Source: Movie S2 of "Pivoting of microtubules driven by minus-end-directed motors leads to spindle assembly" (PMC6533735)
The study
The authors chill mitotic Schizosaccharomyces pombe cells to about 1 °C to depolymerise the metaphase spindle, then rewarm them and film the microtubules live, in wild type and in strains altered in motor proteins or a crosslinker. In this yeast, the nuclear envelope stays intact in mitosis and spindle microtubules grow inside the nucleus from two spindle pole bodies.

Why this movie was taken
It shows one cell of the temperature-sensitive kinesin-5 mutant cut7.24ts (strain CF.391), rewarmed to 37 °C, the non-permissive temperature, to inactivate Cut7. The authors estimate inactivation takes about 3 min. Cells of this strain were pre-treated with hydroxyurea to make them long. Single grey channel: mCherry-tubulin (microtubules and free tubulin). Maximum-intensity projections; the 10-min recordings were generally 13 planes, 0.5 µm apart, every 2 s. Clock in min:s; time 0 is the end of cold treatment and the start of warming. The first frame has no clock. Scale bar 1 µm, pixel 168 nm in the original images.

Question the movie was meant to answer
What do the microtubules do after rewarming when Cut7 is inactivated?

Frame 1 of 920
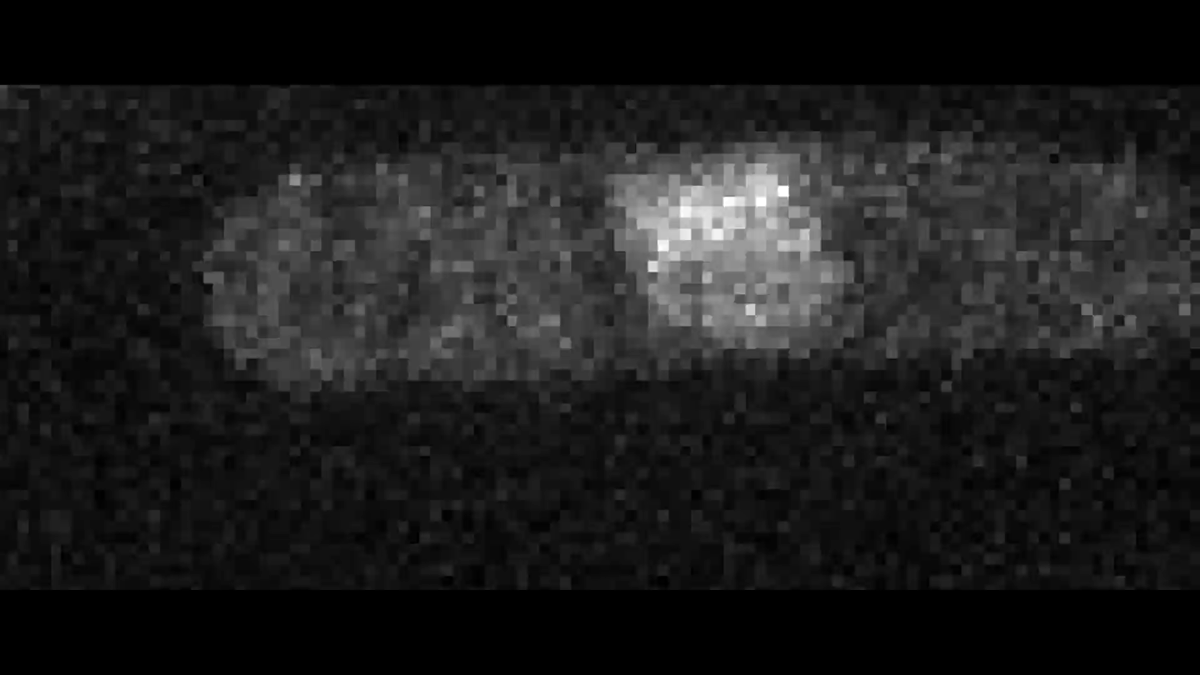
This elongated fission yeast cell is in closed mitosis, so its spindle must form inside an intact nuclear envelope. Normally, two spindle pole bodies set in the envelope nucleate microtubules into the nucleus. Microtubules from opposite poles overlap antiparallel, and the crosslinker Ase1 stabilises the overlap. Cut7, a four-headed kinesin-5, crosslinks both partners and slides them apart, pushing the poles outward against inward forces from kinesin-14s; like other fungal kinesin-5s it can also walk toward minus ends [PMC6517423]. Chilling has removed the metaphase spindle, and rewarming will let microtubules regrow while the heat-sensitive Cut7 fails over roughly 3 minutes. The test is whether the regrown microtubules can still make and hold a bipolar spindle.

No clock is running yet, so the cell should still be cold, and the tubulin appears almost entirely disassembled. mCherry-tubulin fills the nucleus as a diffuse, grainy pool, about twice the cytoplasmic level, and no filament can be made out in either compartment. That enrichment fits mitotic nuclei, which are known to import tubulin, and shows that the envelope is still keeping the two pools apart. One side of the nucleus is dimmer, perhaps where the nucleolus or chromatin excludes tubulin. The pole bodies are unlabelled, so their separation is unknown, and very short microtubule stubs could be lost in the noise.

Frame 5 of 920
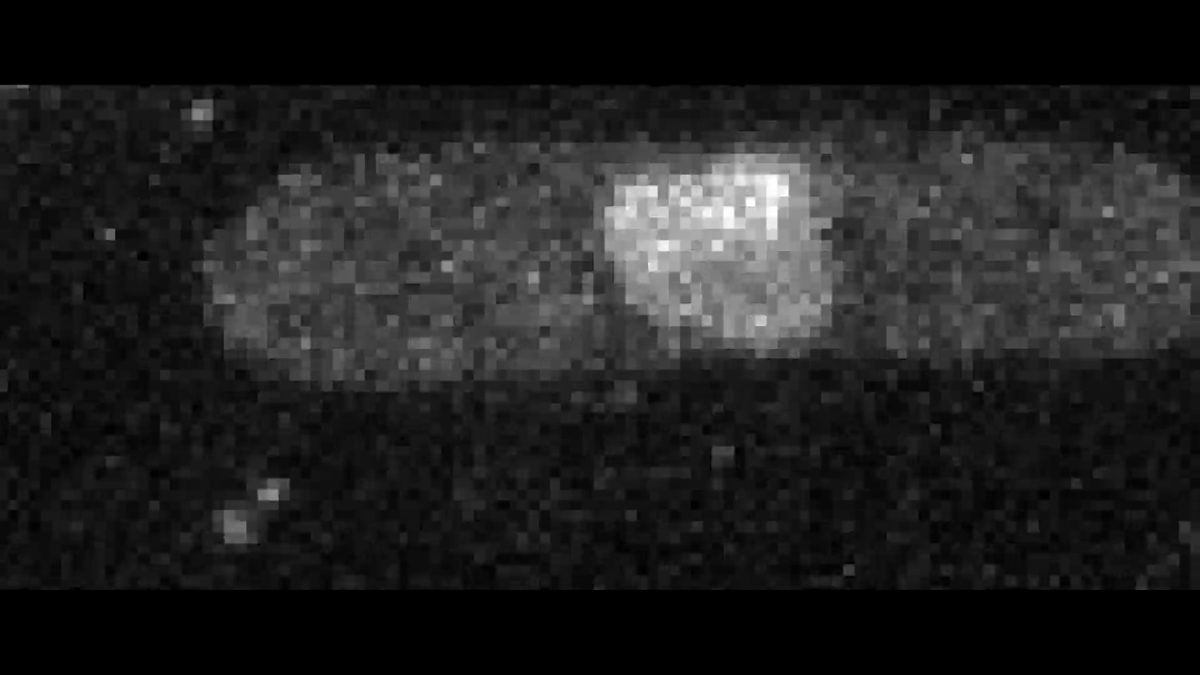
The nuclear tubulin is still largely unpolymerised, so regrowth of the spindle has not visibly begun. mCherry-tubulin remains a diffuse pool sharply confined to the nucleus, with no filament spanning it and no bundles in the cytoplasm. The nucleus looks slightly brighter and better outlined, but this is essentially a single new exposure, and a change of focus could account for that as easily as further tubulin import.

The same side of the nucleus stays brighter while the speckles within it rearrange. This makes the asymmetry more likely to be real, consistent with the suggested exclusion of tubulin by the nucleolus or chromatin, whereas the individual speckles are mostly noise. A short, bright streak at one edge of the richer half could be a first microtubule stub near a pole body, but it would have to persist and lengthen to count as one. Nothing here yet tests Cut7, since there are no visible microtubules for it to slide.

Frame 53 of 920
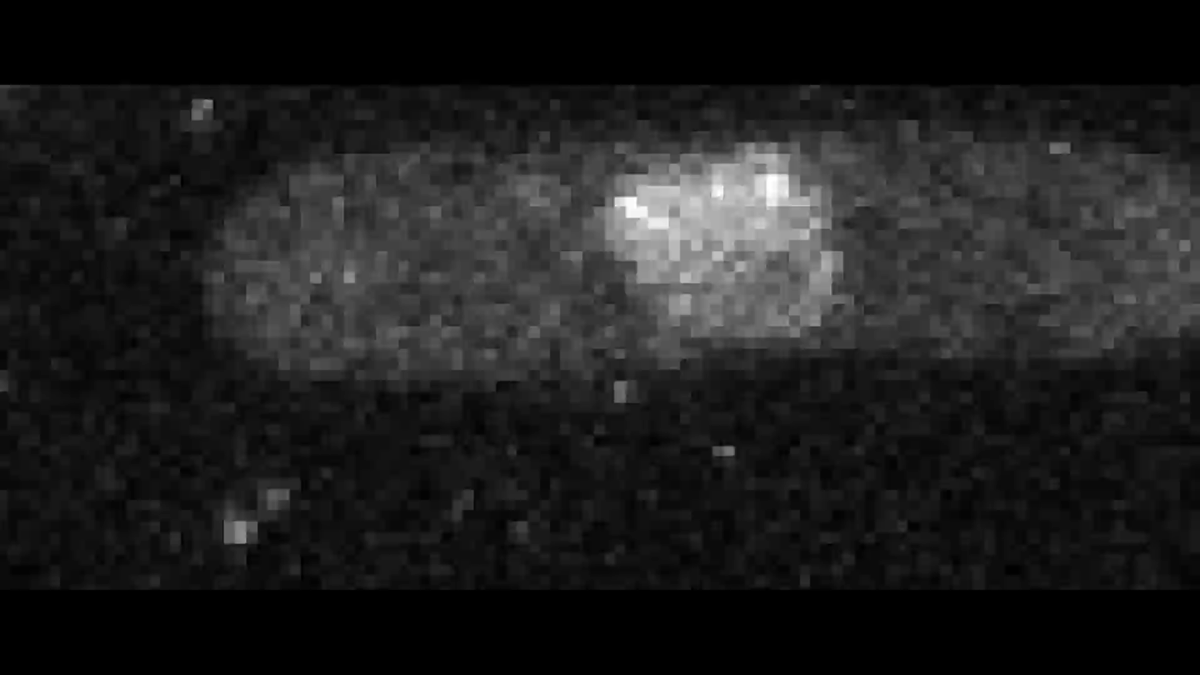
The nucleus keeps two small tubulin concentrations that probably mark its spindle pole bodies, though no spindle has formed. Two foci of mCherry-tubulin recur at nearly fixed places on opposite sides of the tubulin-rich half, while the speckles around them keep changing from exposure to exposure. One is where the earlier candidate streak lay, which strengthens that reading. The other, at the opposite nuclear edge, here looks like a short oblique streak, which one noisy exposure cannot establish as a filament.

With no clock running, the cell should still be cold, so these are better read as cold-resistant microtubule stubs, or tubulin held at the poles, than as new growth. They lie about 2.2 µm apart in projection, with no visible bundle joining them. If they mark the poles, that separation is left over from the chilled metaphase spindle, with the poles held in the intact envelope. Regrowing microtubules would then have to bridge this gap before antiparallel overlaps could form. Most nuclear tubulin remains diffuse, and Cut7 is still untested.

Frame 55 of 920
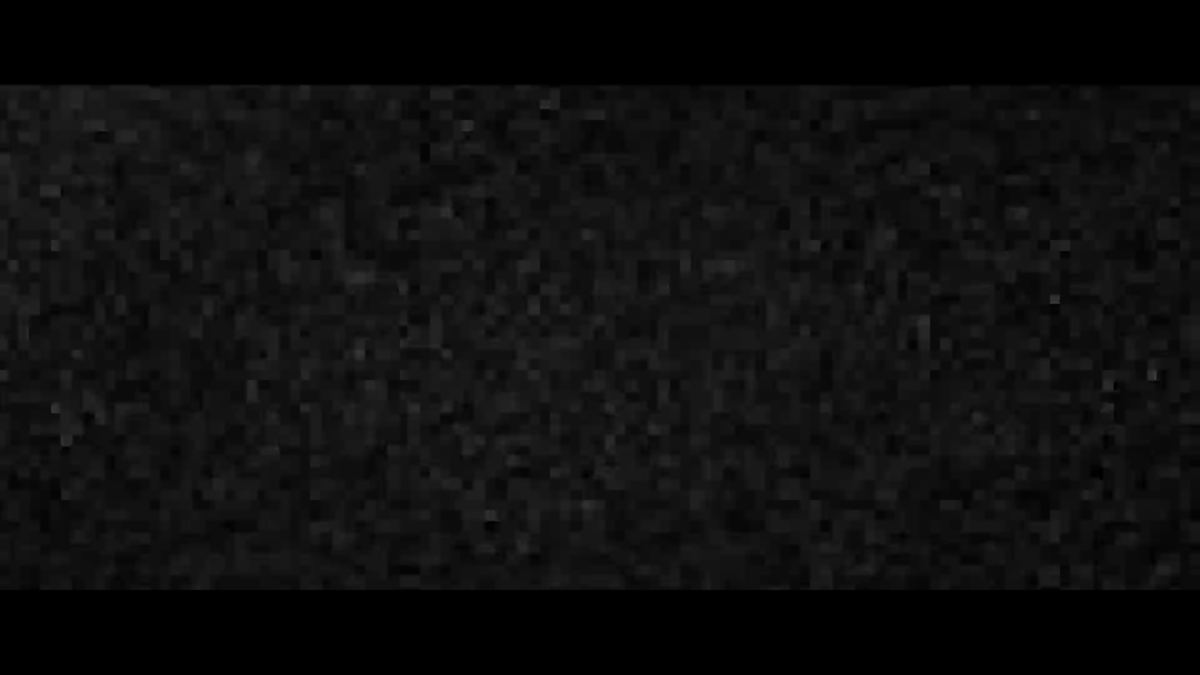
The cell's microtubules cannot be followed at this moment, so the frame gives no evidence that the system changed. The mCherry-tubulin signal is lost from nucleus and cytoplasm alike, leaving only unstructured noise and no cell outline. Tubulin would not behave this way: rupture of the nuclear envelope would spill the nuclear pool into the cytoplasm, polymerisation would concentrate it into bundles, and even complete depolymerisation would leave a diffuse glow. Degradation or bleaching of the whole pool between neighbouring exposures is also implausible. A missed exposure or abrupt loss of focus is the likelier cause, and since the clock has not started it need not mark the onset of warming.

The two candidate pole-associated foci are therefore neither strengthened nor weakened. When the signal returns, the key question is whether they are still on opposite sides of the nucleus at the same spacing.

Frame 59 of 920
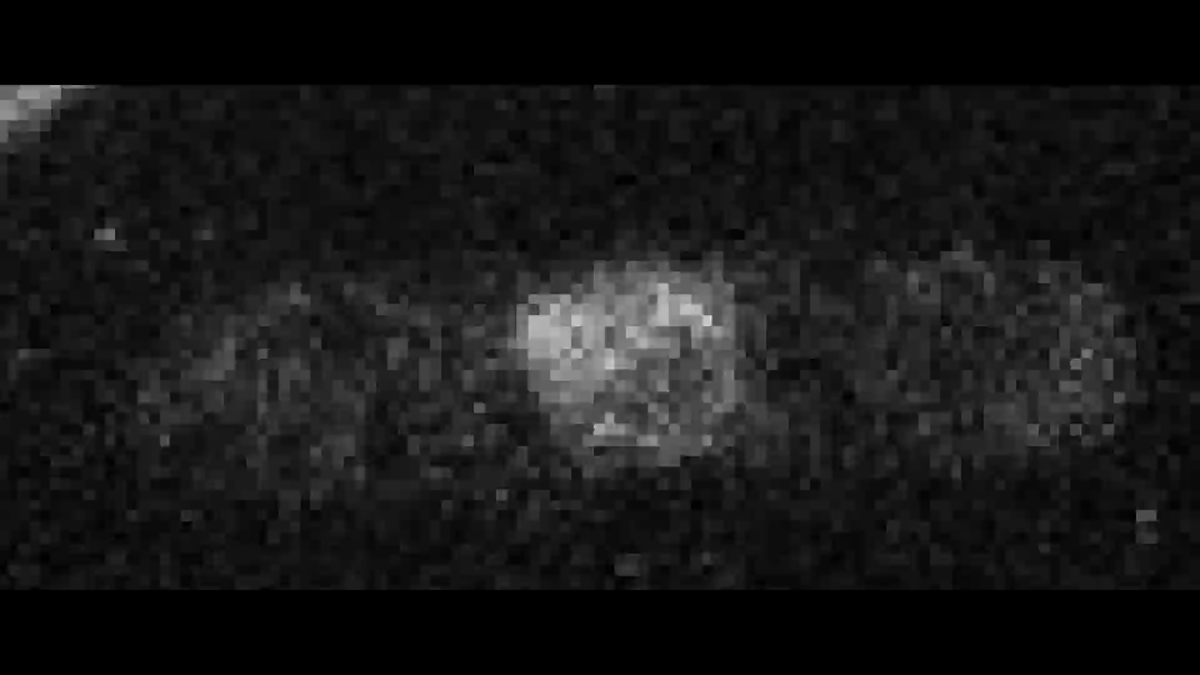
The nucleus has kept its tubulin pool, and no spindle is recognisable, as expected while the cell is still cold. mCherry-tubulin again fills the nucleus well above the cytoplasm, with a sharp boundary. The envelope is therefore still holding the two pools apart, and the blank interval was a recording failure rather than a loss of tubulin. The whole cell has shifted in the field, so nucleus and cytoplasm moved together.

The tubulin-rich half again has bright patches on opposite sides, about 2 µm apart: a broad one at one edge and a short, oblique streak near the other. Their return after the shift modestly supports tubulin or short stubs held at two separated pole bodies. The broad patch could equally be concentrated free tubulin, however, and a third bright spot in the dimmer half shows that not every focus need be a pole.

No continuous bundle joins the candidates, so no antiparallel overlap is visible for Cut7 to act on.

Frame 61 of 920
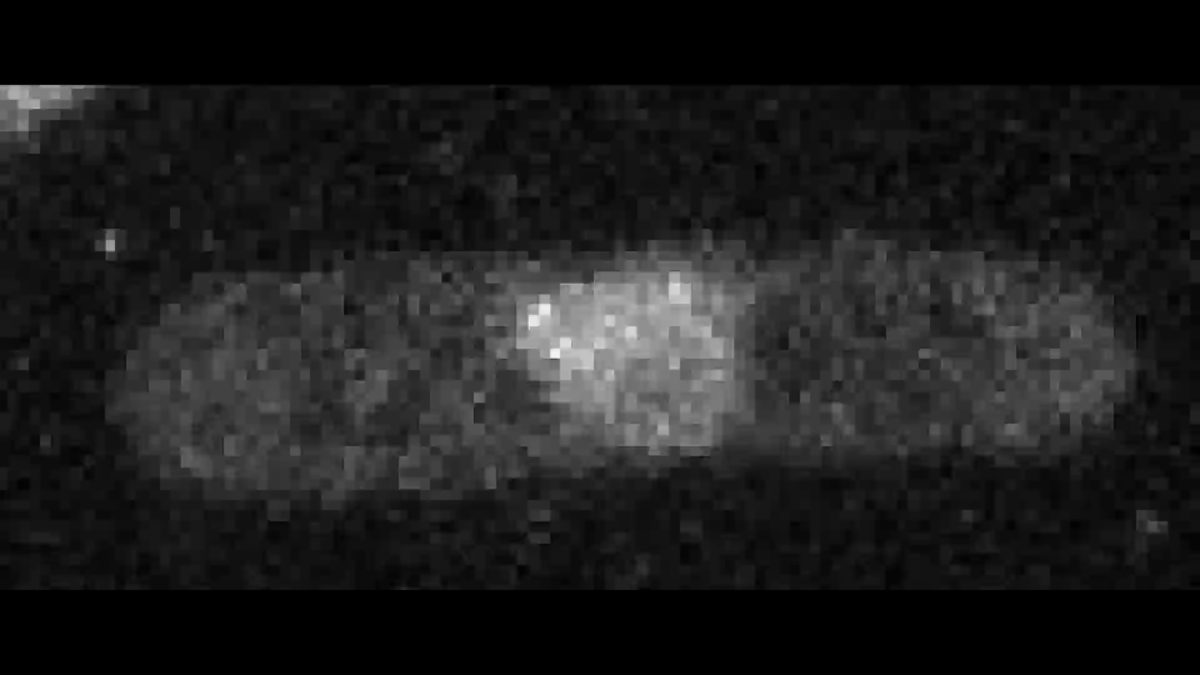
The nucleus still shows tubulin concentrated at two places, probably its poles, with no spindle between them. The mCherry-tubulin focus at one nuclear edge has sharpened into a small bright cluster. A compact spot persists near the opposite edge, again about 2 µm away, while the third spot in the dimmer half has gone and was probably noise. This favours two separated pole bodies, but neither focus has lengthened, which fits a cell that is not yet warming. Other bright specks lie between the two foci without forming a continuous bundle.

Cytoplasmic tubulin now outlines the whole cell, but it has not leaked from the nucleus: both compartments brightened in a single step and the nucleus stays clearly richer, as expected if focus recovered. The envelope is therefore still confining the nuclear pool. With no visible antiparallel overlap, and Cut7 not yet heated, its loss cannot be judged.

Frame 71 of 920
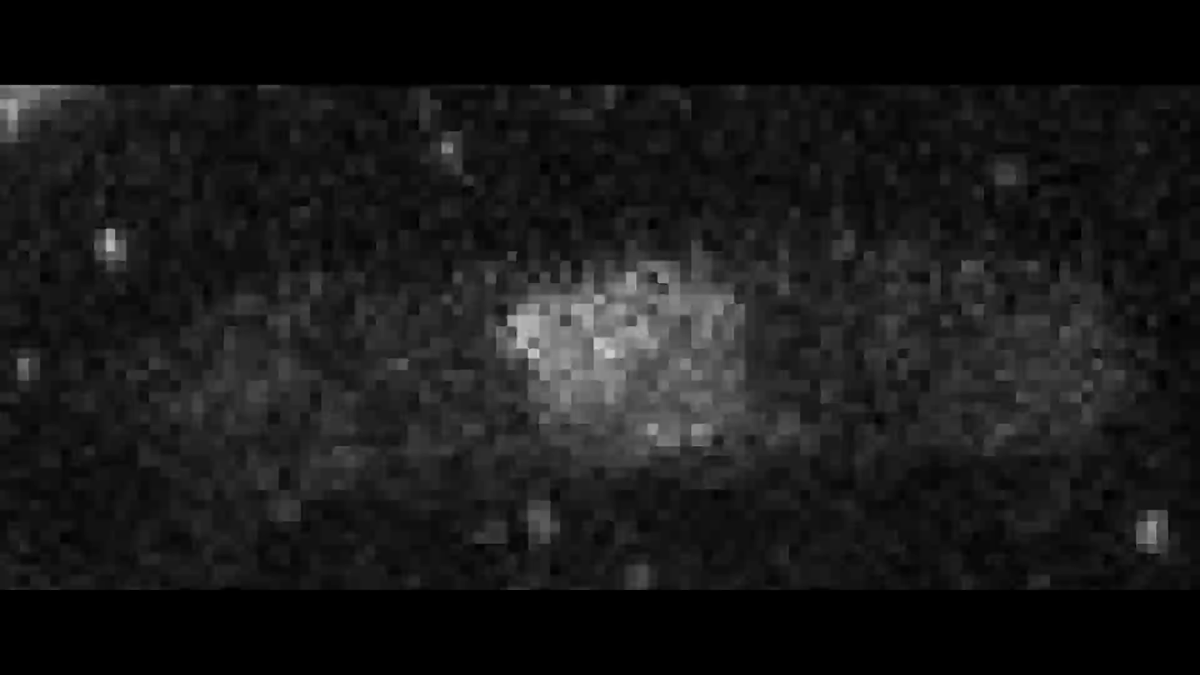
The nucleus has built no spindle, and its two tubulin foci flicker in place rather than grow. At one nuclear edge, mCherry-tubulin spreads into a broad patch, condenses into a compact spot, then remains as a dimmer cluster in the same corner. The opposite focus brightens briefly and then sinks into the nuclear speckle in this exposure. Taken over the interval, both sites are about equally bright and stay about 2 µm apart, so a single dim exposure does not argue against two pole bodies. Short stubs or tubulin held at two poles remain the likelier reading, though locally concentrated free tubulin is possible.

The fading does not show poles coming together: no focus travels toward the other, and Cut7 has not yet been heated. Nucleus and cytoplasm have dimmed together, probably through focus, while the nuclear pool remains enriched and bounded by the envelope. Without a visible bundle, Cut7's contribution is still untested.

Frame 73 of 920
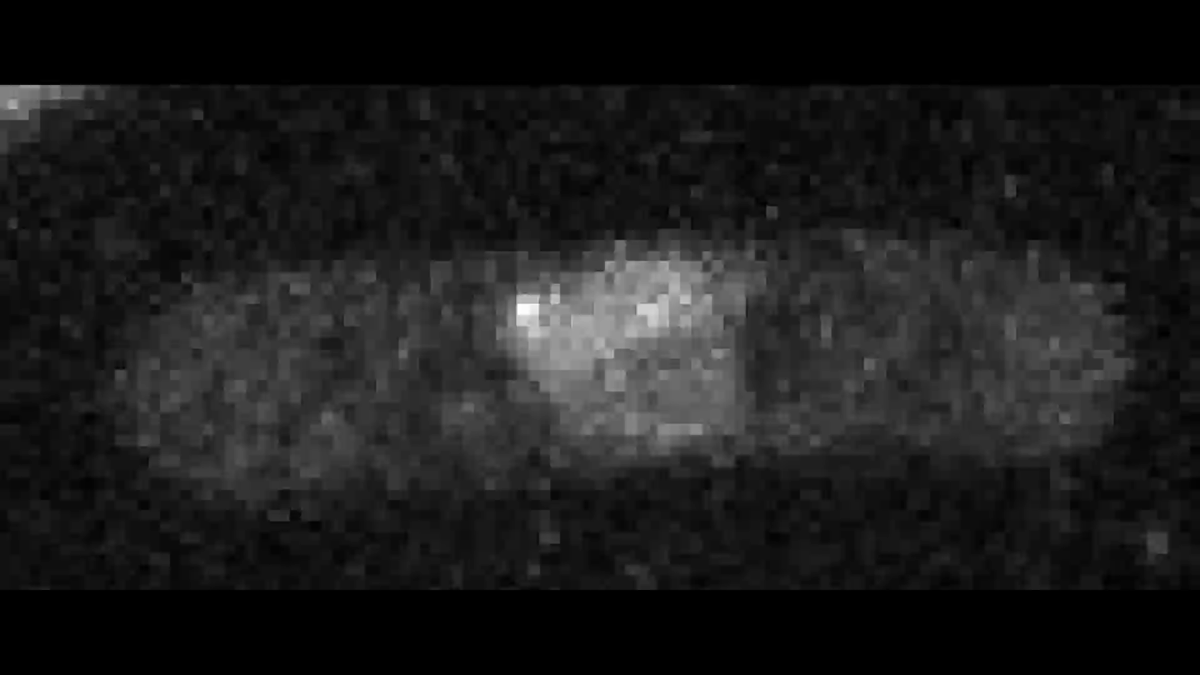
The nucleus holds its brightest tubulin concentration at one edge, probably a short stub or tubulin at a spindle pole body. The persistent mCherry-tubulin focus there has become compact and is the brightest structure in the cell. Nucleus and cytoplasm brightened together, so sharper focus may account for much of the gain, and with no clock running this need not be growth.

A weaker patch lies about 2 µm away, at the second site where a focus has repeatedly appeared. It fits the other pole body, dimmer in this exposure because it lies in a different plane or carries less tubulin. The signal between the two is diffuse, with no bundle, so there is still no visible antiparallel overlap on which Cut7 could act.

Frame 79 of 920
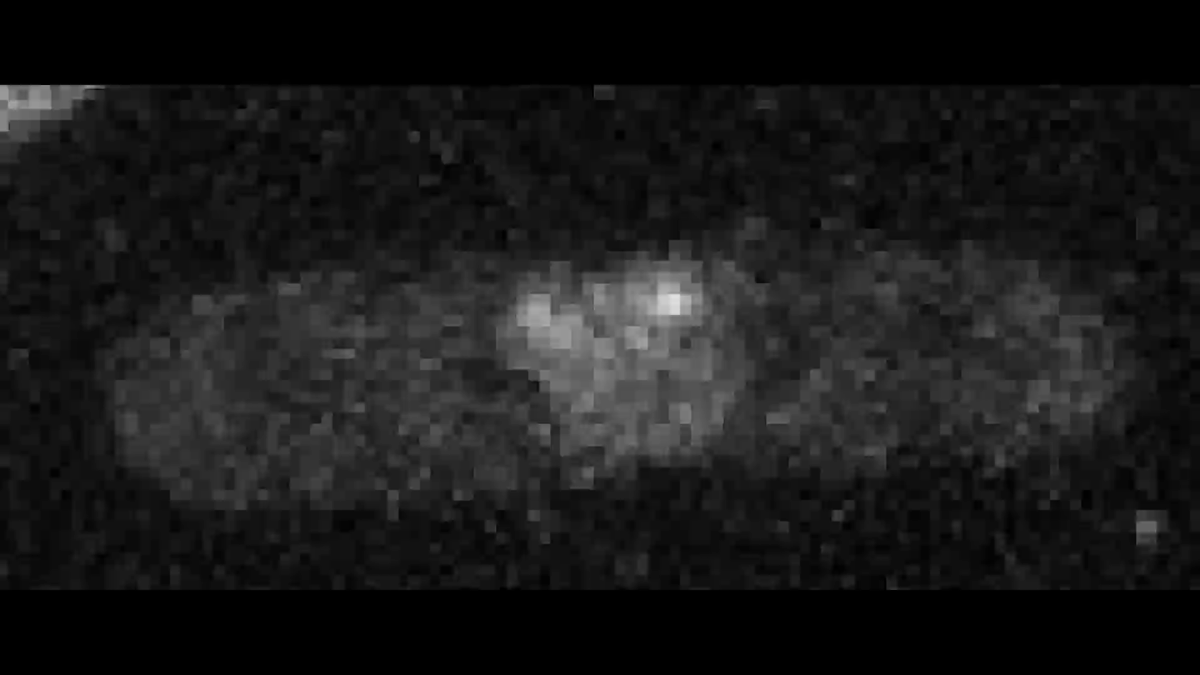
The nucleus still carries tubulin at two separated sites, probably its spindle pole bodies, and the brighter of the two has switched. A compact mCherry-tubulin focus at the second site is now the brightest structure in the cell, while the first persists at the nuclear edge about 2 µm away. Both faded into the nuclear pool before re-emerging, so this is flicker, partly through focus, and not steady growth.

The first focus appears to extend inward as a short oblique streak, under 1 µm long, perhaps a stub or small tuft at its pole. The diffuse nuclear tubulin has dimmed, but the cytoplasm has dimmed in the same proportion, so bleaching or focus explains it better than dimers entering polymer.

No bundle bridges the gap, so no antiparallel overlap is visible. The unchanged spacing suggests poles held in the envelope, and says nothing yet about Cut7.

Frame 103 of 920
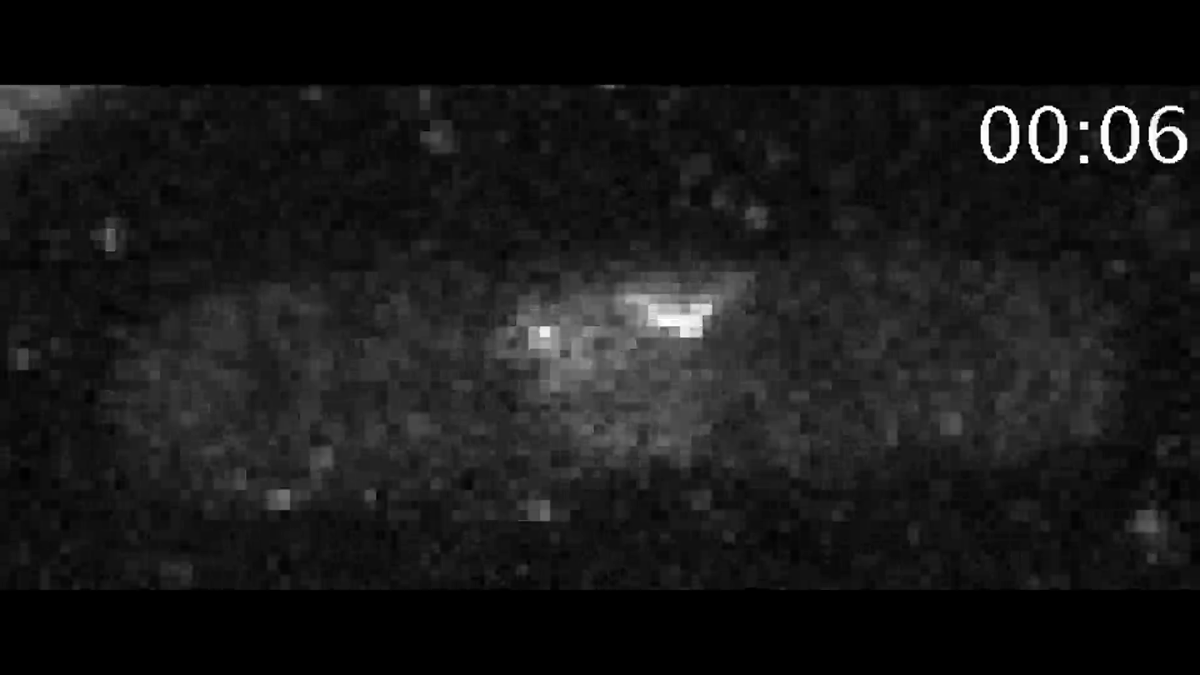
Tubulin is now assembling rapidly as warming begins, with the clearest growth at one of the two probable spindle pole bodies. The foci sharpened just before the clock started, and at 00:00 both are compact and about equally bright. By 00:06 one has become a bar about 1 µm long, with a fainter arm leaving it at an angle toward the nuclear edge, a V already suggested by 00:02. This suggests several short microtubules diverging from one pole. The other focus stays small. The nuclear pool keeps dimming, but the cytoplasm dims in the same proportion, so bleaching or focus rather than consumption of dimers explains most of it so far.

Everything before 00:00 preceded warming, so those foci were probably cold-resistant stubs or tubulin retained at the poles, and growth now starts from them.

The foci remain about 2 µm apart, without a continuous bundle between them. Six seconds is also far short of the roughly 3 min needed to inactivate Cut7, so this early assembly cannot be attributed to its loss.

